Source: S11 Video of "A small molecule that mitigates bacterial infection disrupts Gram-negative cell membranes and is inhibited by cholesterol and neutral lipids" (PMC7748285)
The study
The authors study JD1, a small lipophilic compound found in a screen on macrophages infected with Salmonella Typhimurium. They test what it does to bacteria, to mammalian cells and to artificial membranes.

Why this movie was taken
It is one of a dose series (0.25 to 64 µM JD1) in RAW 264.7 mouse macrophage-like cells; the methods for this assay mention no bacteria. Cells were stained with Nile red (red), a lipophilic dye that labels membranes and lipids, then given 4 µM JD1 with dye kept in the medium. The grey image appears to be transmitted light, though the paper does not say so. Single panel; the fluorescence is described as a maximum projection of five images over 15 µm depth, 40x objective. One frame per hour, with a printed clock from 0 to 16 hours. The label reads "D13 4 uM"; D13 is not explained, perhaps an internal name for the compound. Scale bar 20 µm according to the video caption.

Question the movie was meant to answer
Do the Nile red staining, shape, number or survival of the macrophages change over time at this dose, and if so how and when?

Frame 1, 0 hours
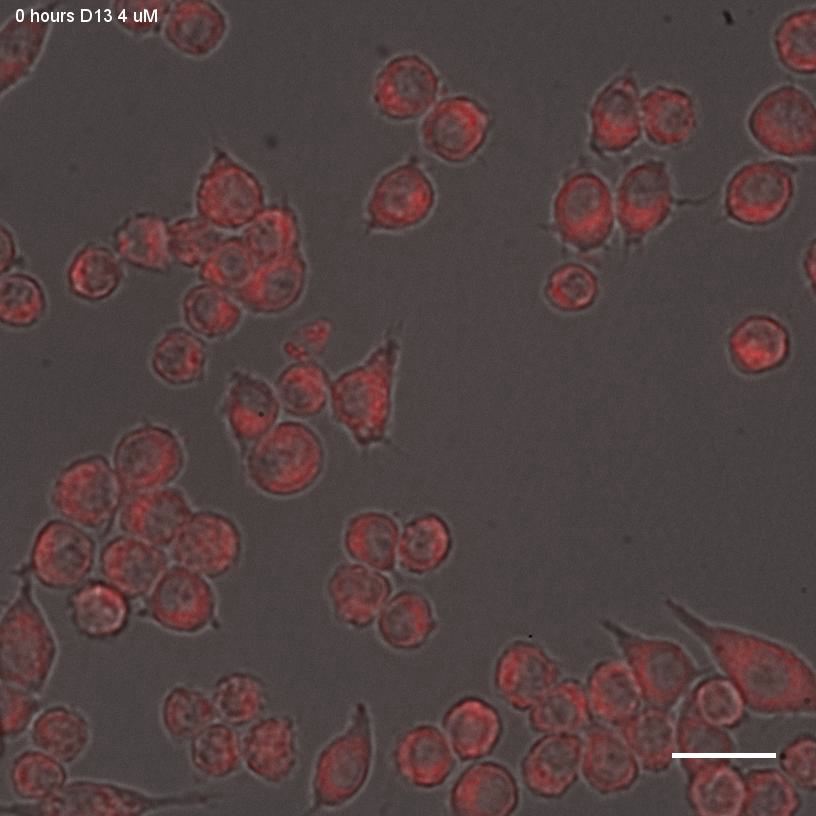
These RAW 264.7 cells are a transformed mouse macrophage line: they adhere to the dish, crawl and ruffle, take up material by endocytosis and phagocytosis, and keep dividing, typically about once or twice in 16 hours in healthy culture. Nile red partitions into lipid and fluoresces mainly there, so it reports the membrane-rich cytoplasm (ER, endosomes, other organelles) and any neutral-lipid droplets. JD1 is itself lipophilic, so the experiment asks whether 4 µM disturbs host membranes, alters lipid storage or kills the cells. Damage could appear as blebbing, swelling, dye redistribution, detachment or halted growth; tolerance would appear as continued movement and division. Because dye stays in the medium, brighter staining alone could simply mean further uptake.

At the start the population looks largely healthy. Most cells are round and about 10–14 µm across, with continuous outlines and Nile red filling a cytoplasm around a dimmer nucleus, often thicker on one side where organelles probably gather. Few discrete bright droplets stand out, suggesting modest lipid storage. Some cells are spread or spindle-shaped with tapering processes, so they are gripping the substrate. Tight clusters probably include recent sisters, and open space remains for growth. One small, fragmented stained body is probably a dead cell's remains, present at baseline.

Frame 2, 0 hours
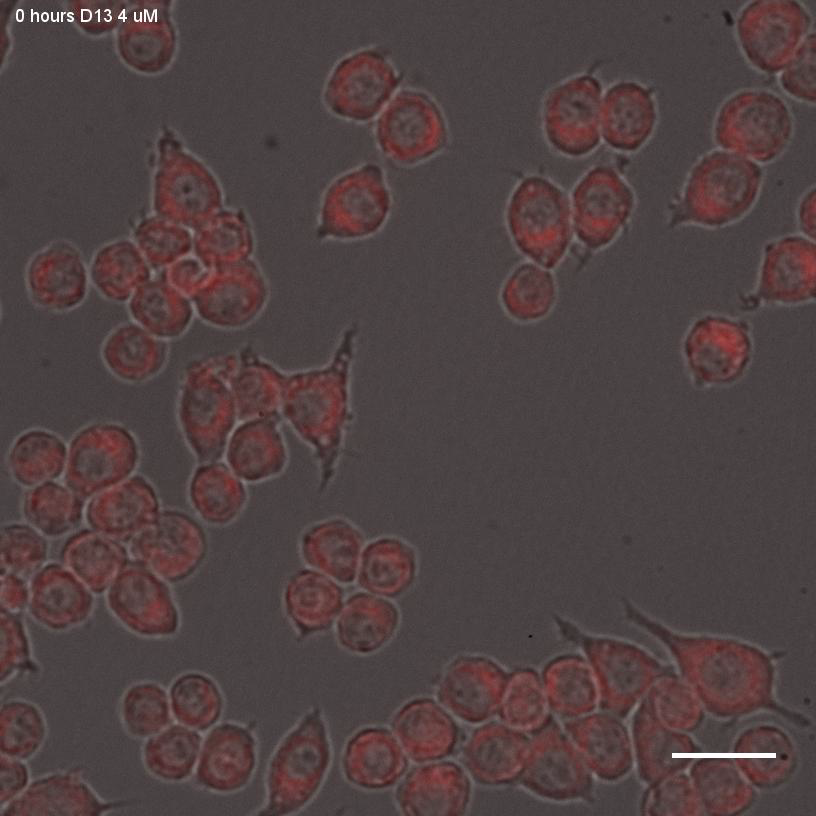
The macrophages are still crawling, handling debris and probably dividing, so 4 µM JD1 has not visibly disabled them. The large round cell in the central group, about 14 µm across, has been replaced by two cells of about 11 µm. This fits a mitotic cell completing division, though cytokinesis itself fell between frames and a neighbour could have crawled in. Beside it, the spread cell has drawn out thin processes at both ends, which requires working actin and adhesion, and a cell near the field edge has gained a tail and touched its neighbour.

The stained fragments now lie against an elongated macrophage, which may be starting to engulf them; contact alone does not show uptake.

Nile red is about 18% dimmer and more even, while the cells keep intact outlines and dim nuclei, without widespread blebbing or swelling. Cells at every other dose compared, from 0.25 to 64 µM, dim by 14–21% over the same step, so JD1 is not the likely cause. Dye from the stronger loading stain is probably leaking back toward the weaker dye in the medium; bleaching or focus could add to this. The clock still reads 0, but with hourly frames these changes took about an hour.

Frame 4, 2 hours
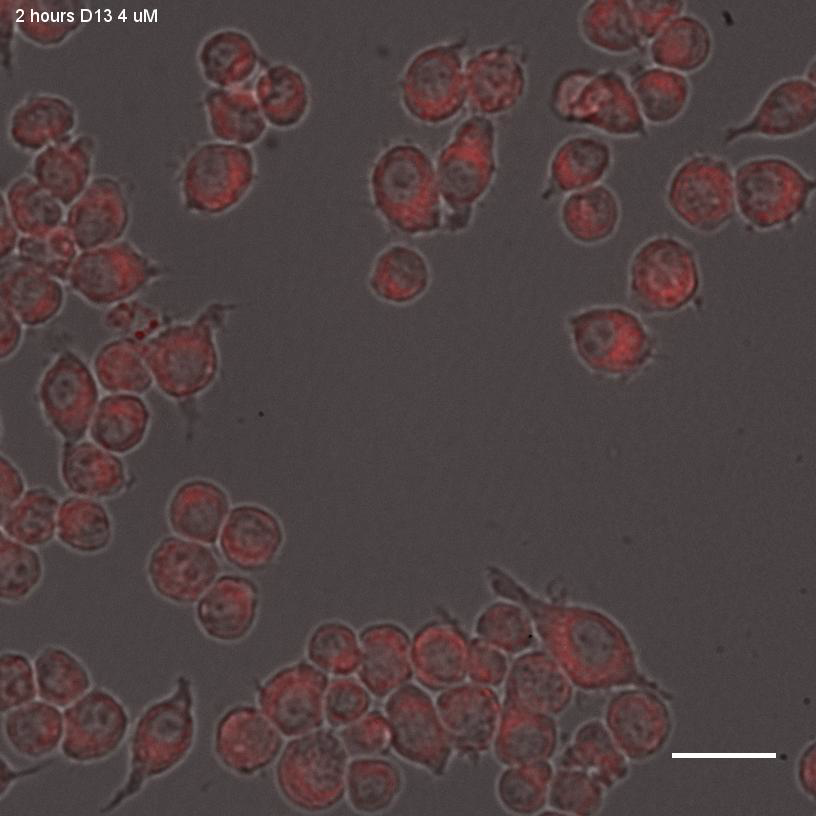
The macrophages are still reshaping their attachments and probably dividing, so the first couple of hours in 4 µM JD1 bring no visible toxicity. In two groups in the upper part of the field, a cell about 14–15 µm across has given way to a touching pair of about 11 µm each. Cytokinesis again fell between frames. The spread cell beside the debris has shortened the long processes it had drawn out, while a rounded cell at the far edge has flattened and become polarised. Nile red is now denser on one side of its nucleus, probably where ER, Golgi and endosomes gather.

The dead-cell fragments have come away from the elongated macrophage and remain outside cells, which weakens my earlier suggestion of engulfment. They now contain intensely stained spots, probably concentrated lipid. Living cells show neither such spots nor general brightening, blebbing or swelling. The shared sideways displacement is stage drift rather than migration, and it makes whole-field counts unreliable.

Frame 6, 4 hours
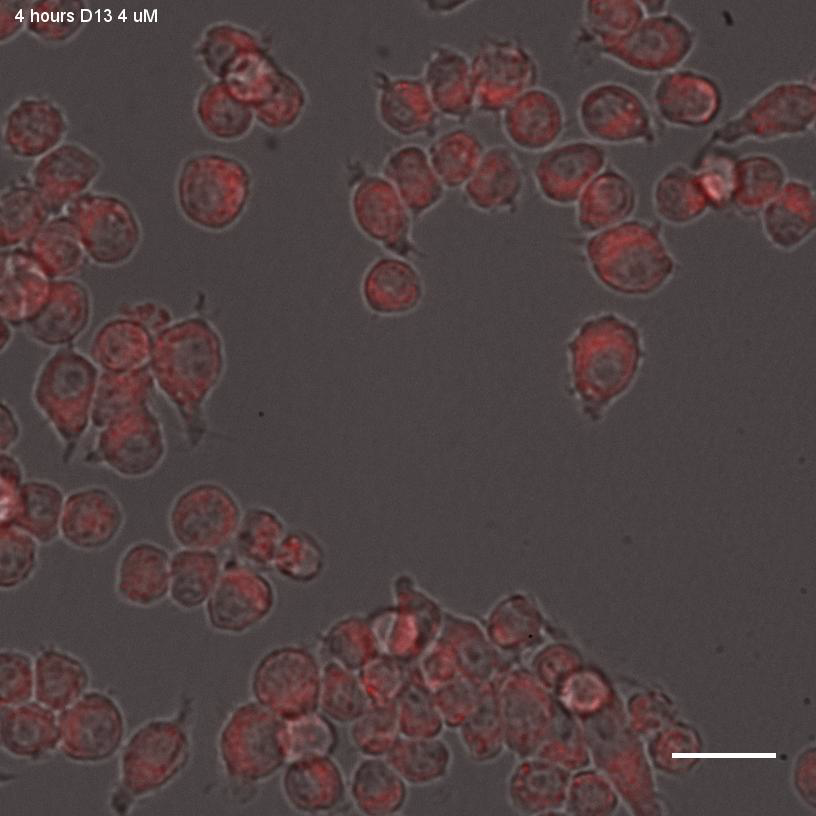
The macrophages are now going through a burst of division, the clearest sign yet that 4 µM JD1 leaves their cell cycle running. In the upper central group, four cells, most about 13–14 µm across, have become roughly seven cells of about 10–11 µm. The isolated foursome lower down has become six: two members enlarged first, then each was replaced by a touching pair. Growth before replacement supports division over immigration, although cytokinesis itself was again missed.

Some cells now sit partly on neighbours as bright, refractile bodies, probably rounded for mitosis or crowded upward; loosening before death is possible. One new pair below the left-hand cluster is small, with patchy, intense Nile red. These are probably fresh daughters with condensed cytoplasm, but early injury would look similar.

The large spindle cell stretched along the lower cluster, then lost its long upper process as its body moved along the cluster's edge, so adhesion and contractility still work. Nile red shows no population-wide rise. The dead-cell fragments have lost their intense spots, whether through uptake, dispersal or focus.

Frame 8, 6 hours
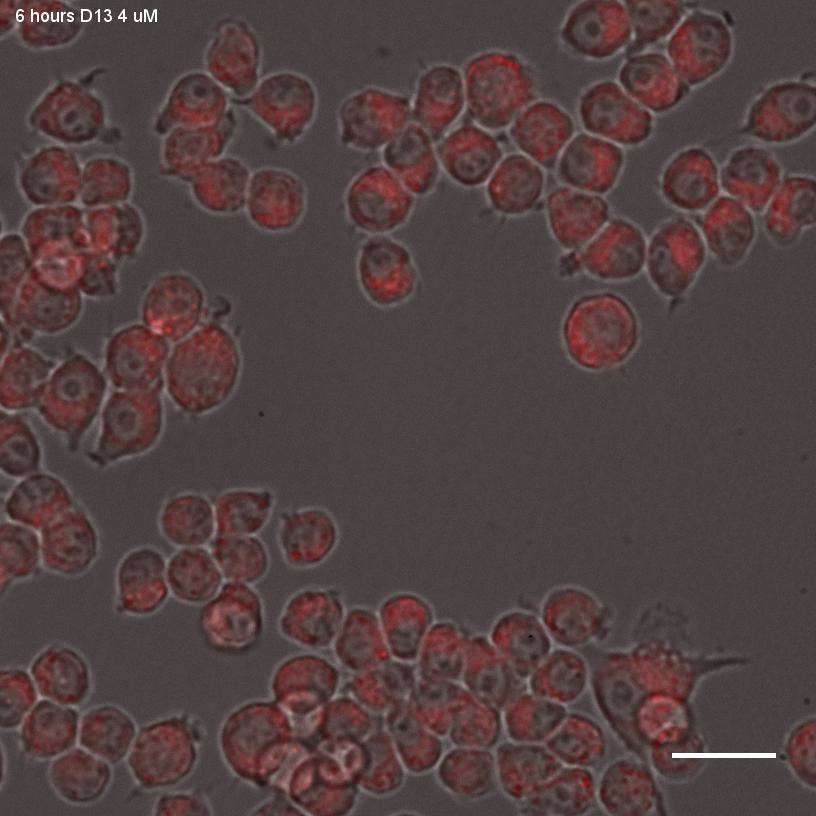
The macrophages keep dividing at 6 hours, and one division is now caught in progress. The large cell at the lower edge of the upper right group passed through a two-lobed stage and became two daughters, so the actomyosin machinery of cytokinesis works in 4 µM JD1. The isolated round cell in the upper left also became a pair. The lone spiky cell has withdrawn its projections and rounded up, probably for mitosis.

The small, patchy pair I thought might be injured now looks smooth and ordinary, supporting fresh daughters. Refractile cells in both upper groups have settled into a single layer, weakening the idea that they were detaching to die.

The large spindle cell has spread a broad, ruffling margin, which needs active actin assembly. Stained fragments beside one macrophage have largely vanished while it gained intense Nile red spots. It probably ate them, though dispersal is possible. But spots are also appearing in cells far from the debris, with a count per cell area about triple that at 4 hours, and mean staining is up by about a tenth. The cells are therefore starting to take up dye or gather lipid more widely. At 0.25 µM staining does not rise and spots stay almost absent, so this may be an effect of the dose.

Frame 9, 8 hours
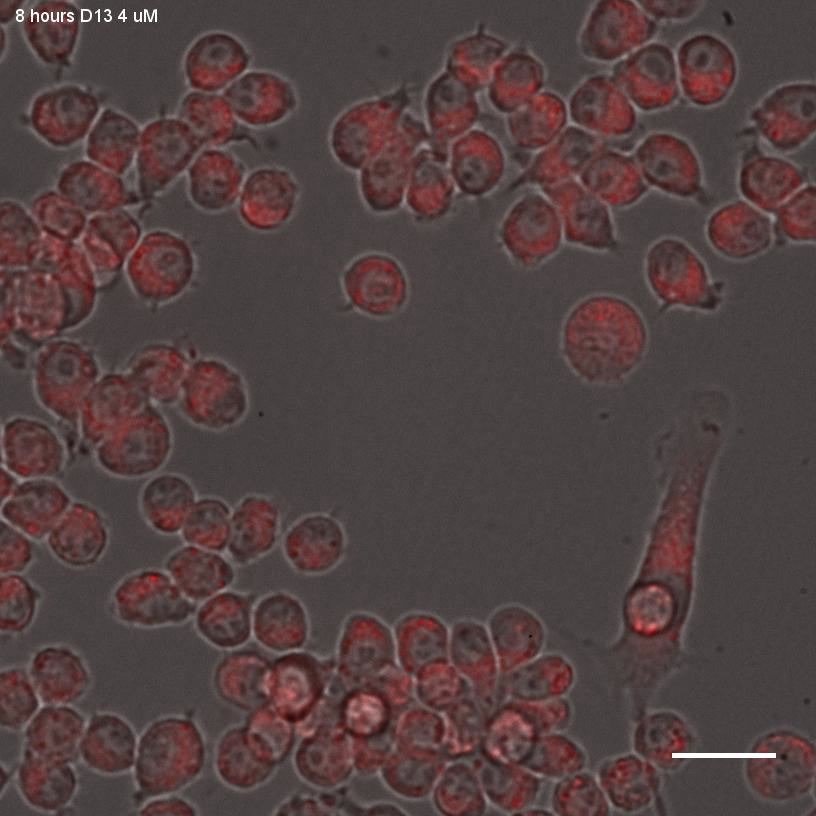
The macrophages are still strongly motile at 8 hours. The large spindle cell, which had a ruffling margin at 6 hours, has stretched to about 60 µm, with a thin, flat front extending into the open space and a narrowing tail still reaching toward cells behind it. This requires actin protrusion, new adhesions and rear traction, so 4 µM JD1 has not disabled them. A round, Nile red-rich body about 10 µm across has travelled with it. It is probably a small or dying cell stuck on top or engulfed; a flat projection cannot tell which.

The lone rounded cell has probably now entered mitosis. At 6 hours it was about 14 µm across, with stained cytoplasm ringing a dim nuclear centre; now it is about 16 µm across, Nile red fills it evenly and dark streaks cross its middle. That fits nuclear envelope breakdown and condensed chromosomes. Because the nucleus still seemed intact in the previous frame, the rounding alone does not show a slow mitosis.

Bright, rounded bodies persist on the lower cluster, so my suggestion that such cells simply settle does not hold everywhere: crowding, mitosis or early death remain possible. Most cells keep intact outlines, while Nile red spots go on multiplying in them.

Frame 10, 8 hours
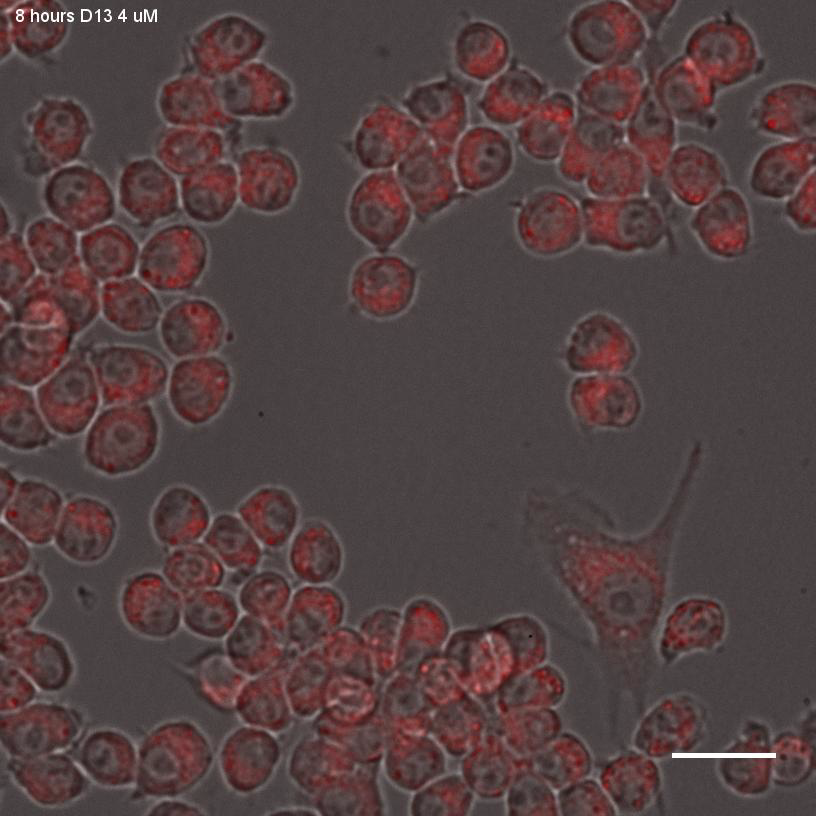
The lone rounded macrophage has completed mitosis within about one frame interval, an hour, so 4 µM JD1 has not visibly arrested it. The 16 µm cell has given way to two touching cells about 12 µm across, the size expected if its volume were shared. They lie on either side of the line of its streaky centre, which supports my reading of a chromosome plate. Nile red, spread evenly in the parent, is now excluded from a distinct nuclear region in each daughter, so nuclear envelopes have probably re-formed.

The large spindle cell has turned: a broad, thin margin now spreads sideways, while its former front has narrowed to a process that is probably retracting. The round body it carried is gone, and a spotted, irregular cell sits beside it. That is probably the same body, reattached, which weakens my suggestion that it was engulfed or dying.

Cells still crowd and overlap in the lower cluster, without widespread blebbing. Their Nile red keeps shifting toward separate spots, and mean staining is nearly a fifth above its low at the second frame.

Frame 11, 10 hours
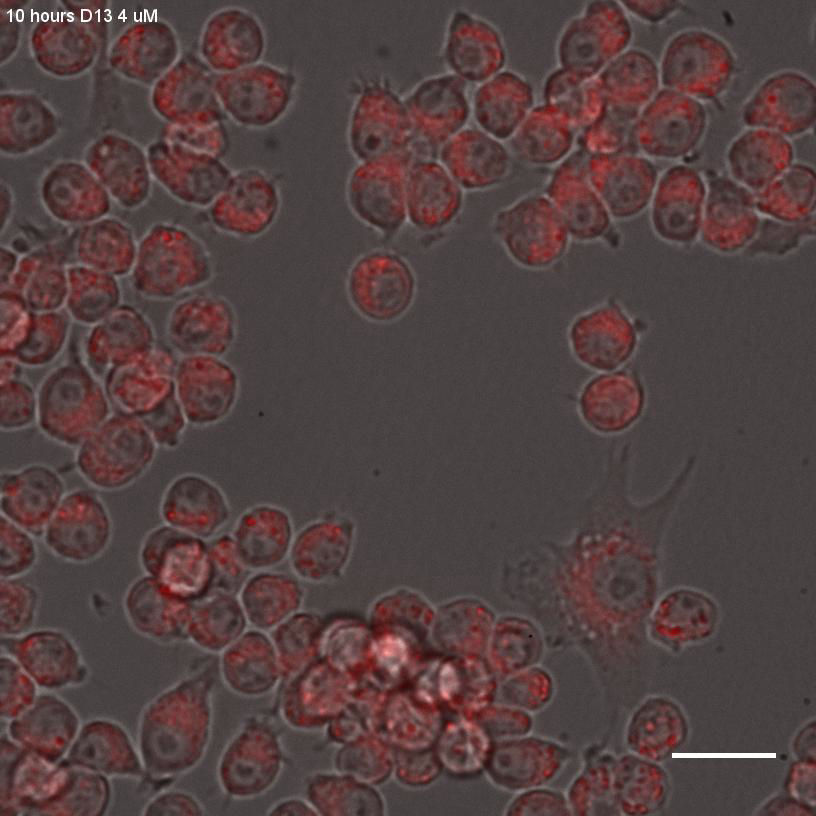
The macrophages of the lower cluster have piled into a compact mound within a single hourly frame step. Several cells now sit on neighbours as bright, refractile bodies, and gaps have opened along the cluster's lower side. Division in a crowded space plus cell–cell adhesion and contraction probably drive this, but loosening before death remains possible. Similar mounds build up at 0.25 µM, so stacking does not need this dose. Single raised cells in other groups show that it is not confined to one spot. Much of their brightness is refraction, so it does not show extra dye.

Elsewhere the cells look viable. The two daughters remain intact, and a round cell beside the mound has stretched into a tapered, polarised shape. The large spindle cell has spread into a star-like form with a ruffled side margin. Its old front has thinned, supporting retraction, and pale granules now ring its nuclear region, probably endosomes or lipid droplets. The spotted cell touching it remains whole, further weakening my suggestion that it was dying. Nile red is now clearly more punctate in cells away from the mound, at close to one resolvable spot per 100 µm² of cell, so focus in the raised cells is not the explanation.

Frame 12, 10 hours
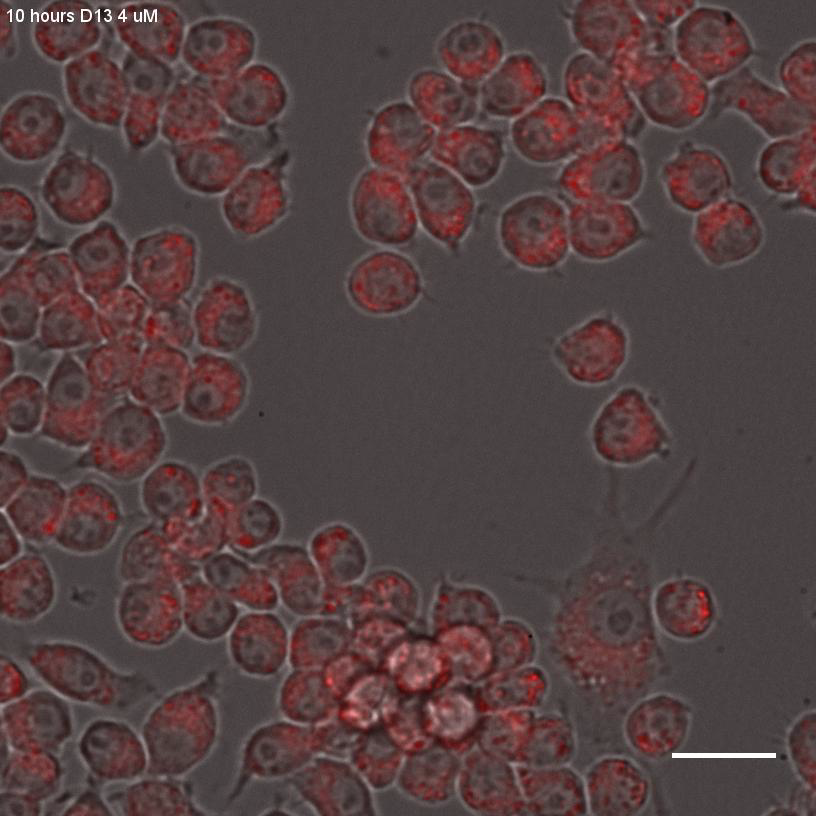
The macrophages are re-spreading and rearranging, which argues against the raised cells being in the process of dying. Several refractile cells that sat on neighbours in the upper groups and left-hand cluster are gone, with mostly flat, intact cells in their place. They probably settled back onto the dish, some perhaps after dividing. The lower mound still holds about five raised bodies, but cells have filled the gaps beneath it and linked it to the group on its left. Crowding with active adhesion now explains the mound better than detachment.

The two daughters have parted and become angular with small projections, so they have regained adhesion and motility after mitosis. The large spindle cell has withdrawn its ruffling side margin, leaving thin fibres; its pale granules now gather toward one end, probably by transport or cell reshaping. The formerly spotted cell is rounder, with Nile red-rich material concentrated on one side. Mean Nile red has climbed about a fifth from its low in the second frame, back to the level at the start, but the dye is now gathered in spots rather than spread evenly.

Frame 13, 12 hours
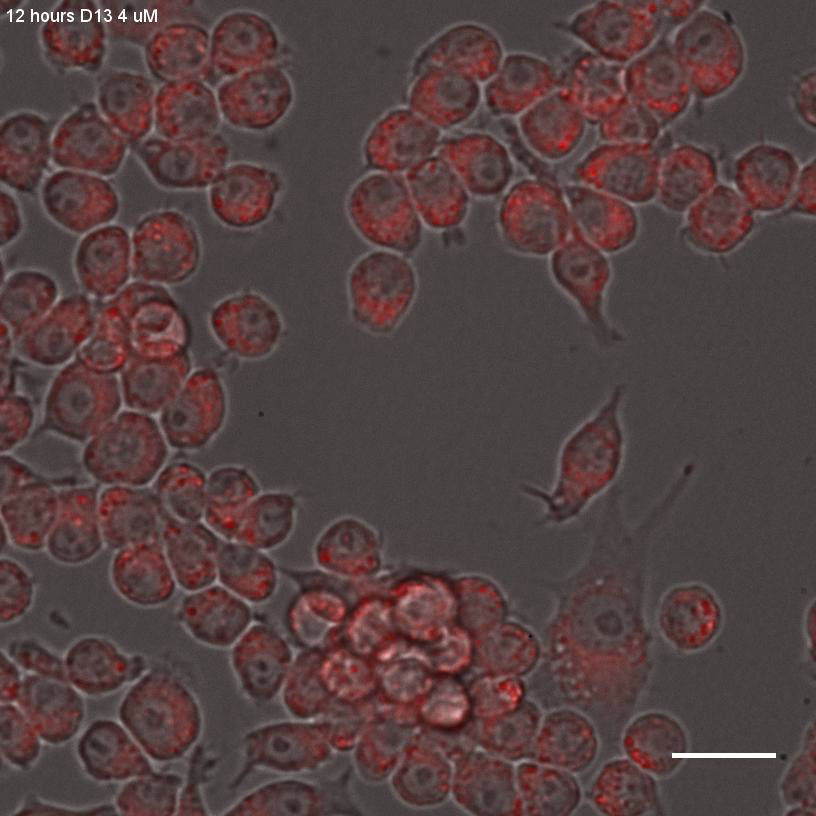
The macrophages keep piling up in the lower mound while those at its margins migrate, so 4 µM JD1 still shows no general toxicity at 12 hours. About seven refractile bodies now stack there, up from about five, and a new one sits on the left-hand cluster. The re-settling I described at 10 hours is therefore not the overall trend. Division in a crowded, cohesive group, with contraction by cells beneath, is the likeliest cause, though weakened attachment could contribute. One mound cell has a clear, Nile red-poor region pushing its stained cytoplasm aside: possibly a large vacuole and early injury, or refraction from overlap.

The two daughters have moved apart, to about 35 µm. One has probably joined the upper group, trailing a tapered process; the other is spindle-shaped with a forked end, so adhesion and traction work in both. The large spread cell stays flat beside its round neighbour, whose Nile red has dispersed into separate spots. Across the population, both staining and spot number have levelled off, so the cells may be near a new balance between gathering and losing dye or lipid.

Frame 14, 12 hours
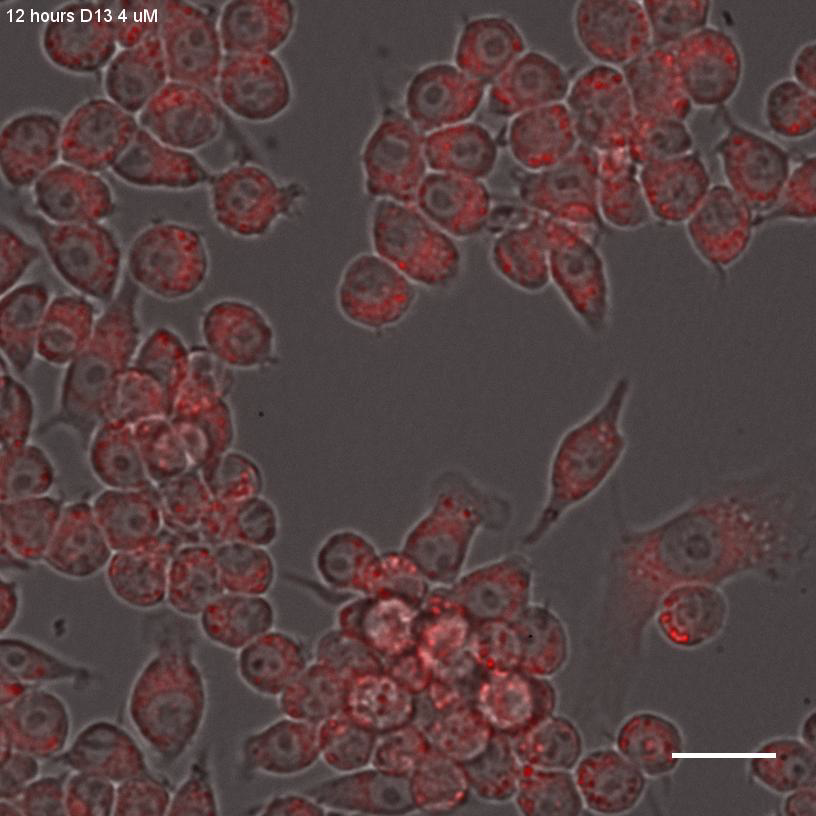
The mound macrophages are partly re-spreading, which again favours living, adherent cells over detachment. About four strongly refractile bodies remain of the seven, so piling is reversible. Along the upper edge, one cell has pushed a thin, ruffled lamella into open space, probably driven by branched actin, and its neighbour has become angular. The cell with the suspected vacuole cannot be picked out now, which leaves refraction or injury unresolved. Overlap has meanwhile grown in the left-hand cluster, so crowding moves around.

The large spread cell has carried its nucleus about 20 µm toward its round neighbour, fanning out ahead and leaving a thin sheet behind. Its granules have switched to the new front, so they were probably transported or carried as the cell repolarised. The round neighbour, now touching it, stays whole with Nile red-rich spots along one side. The forked daughter has resolved its fork into a single process. Nile red remains punctate in many cells, with no further population-wide rise since 10 hours.

